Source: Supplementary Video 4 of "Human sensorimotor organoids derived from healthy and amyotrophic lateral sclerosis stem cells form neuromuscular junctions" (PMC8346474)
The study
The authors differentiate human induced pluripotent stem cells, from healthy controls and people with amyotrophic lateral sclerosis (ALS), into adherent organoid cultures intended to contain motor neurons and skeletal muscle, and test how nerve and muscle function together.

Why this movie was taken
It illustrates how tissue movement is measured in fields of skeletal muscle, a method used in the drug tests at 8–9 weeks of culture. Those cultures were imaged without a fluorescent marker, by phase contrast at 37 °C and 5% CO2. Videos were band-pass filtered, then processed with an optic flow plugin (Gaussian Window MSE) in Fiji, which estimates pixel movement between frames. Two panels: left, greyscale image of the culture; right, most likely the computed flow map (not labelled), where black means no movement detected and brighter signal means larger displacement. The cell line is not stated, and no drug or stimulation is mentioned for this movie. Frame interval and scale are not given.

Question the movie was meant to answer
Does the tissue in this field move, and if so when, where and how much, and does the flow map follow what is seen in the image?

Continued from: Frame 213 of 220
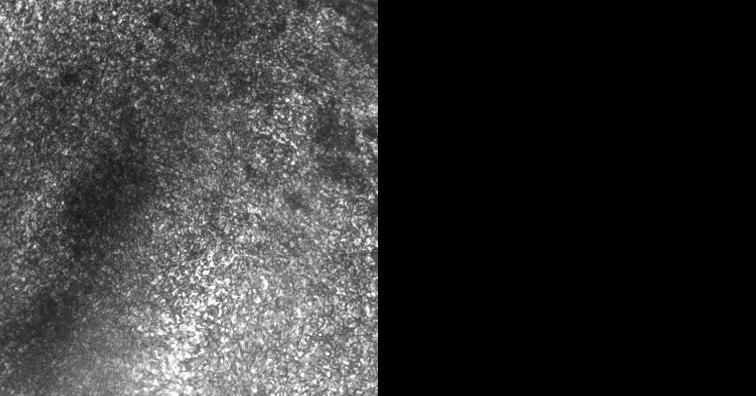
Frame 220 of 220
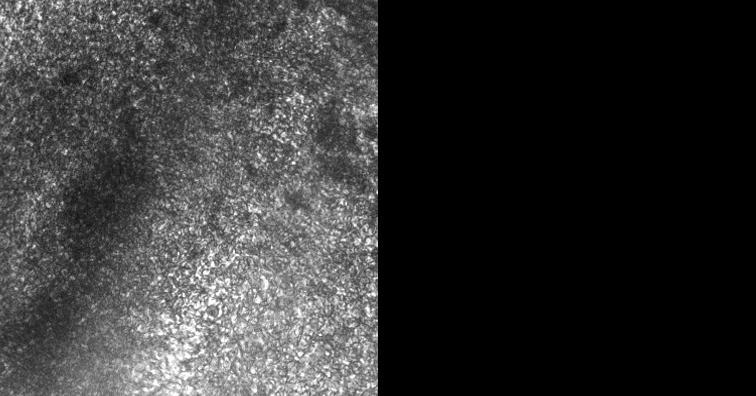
The tissue is still completing its fourth recoil as the movie ends. The two regions creep apart to the last frame, and the remaining shortening falls from about a quarter to a tenth of its peak, although the flow map is black throughout. The fibres are most likely nearly relaxed, with calcium mostly back in the sarcoplasmic reticulum and stretched matrix supplying the slow final return.

Over the whole movie, the same two regions moved in four brief episodes of inward shortening and slower outward release, unevenly spaced and separated by long rests. The broad flow pulses match landmark shifts closely in every episode, so the map follows real movement in both phases. It misses the slow tail of each recoil, and most faint specks near the dark band coincide with changes in image grain. The map cannot report direction or held force. Nor does it identify the trigger: blocking acetylcholine receptors, and seeing whether these episodes stop, would help separate motor neuron drive from the muscle's own activity.

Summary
Muscle fibres shorten when released calcium lets myosin pull on actin, and they lengthen as calcium is pumped back and stretched matrix recoils. Fibres were not resolved here, so muscle is inferred from movement. Four brief contractions begin at about frames 52, 94, 163 and 205. Each shortens within two to five frames, drawing the same two regions together around a nearly still zone, by about 5%, 4%, 5% and 4% of the distance between them. Each is then followed by outward recoil, starting at about frames 57, 99, 167 and 208. Half of the shortening is gone within about two to four frames, but the rest creeps back over a dozen frames or more. The tissue also creeps outward at the start, perhaps after an unrecorded contraction, and has about a tenth of its last shortening left at frame 220. Intervals between contractions were uneven, roughly 43, 68 and 42 frames. Either motor neurons or spontaneous muscle activity could have triggered them.

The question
The movie largely answers this. The tissue moves, in two regions during four episodes, and the flow map lights up at about frames 52–62, 94–102, 163–171 and 205–212. In all four episodes the map follows, frame by frame, how fast the landmarks move, in both shortening and recoil. It has two limits. It misses slow movement: it goes black while a quarter to a third of each shortening still remains, as at frames 63, 103, 172 and 213. It also gives a few faint specks, at frames 84, 107, 179 and 200, that coincide with abrupt changes in image grain and at most a small outward catch-up; the specks at frame 94 instead mark the real start of the second contraction. "How much" is only relative, because scale and frame interval are missing. The map shows neither direction nor held force.

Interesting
First, inward displacement falls smoothly to zero at the same still zone in all four episodes and becomes smaller again beyond the two regions. That favours fibres spanning the zone and pulling both ends inward, with tissue outside them stretched, over two groups each contracting around its own centre. I am confident of the pattern, moderately of the cause. Muscle staining and calcium imaging of the same field would test it.

Second, recoil is slower than shortening in every episode and has a long tail. Slow calcium removal by immature sarcoplasmic reticulum, or viscous matrix and neighbouring cells, could cause it; the late creep is probably mostly passive. Timestamped calcium and force recordings, with and without slowed calcium pumping, would separate these.

Third, the two contractions that followed the shorter gaps (about 42–43 frames) were smaller than the one after 68 frames and the first, which came after at least 51. Recovery during rest might allow more fibres or more calcium to be recruited, but with four events this may be chance. Long recordings could test the correlation. In other iPSC co-cultures, blocking acetylcholine receptors and sodium channels stopped contraction (PMC7349825), whereas stem-cell-derived myotubes can also fire spontaneous action potentials (PMC4672046), so receptor block in this field would be the informative test of nerve drive.

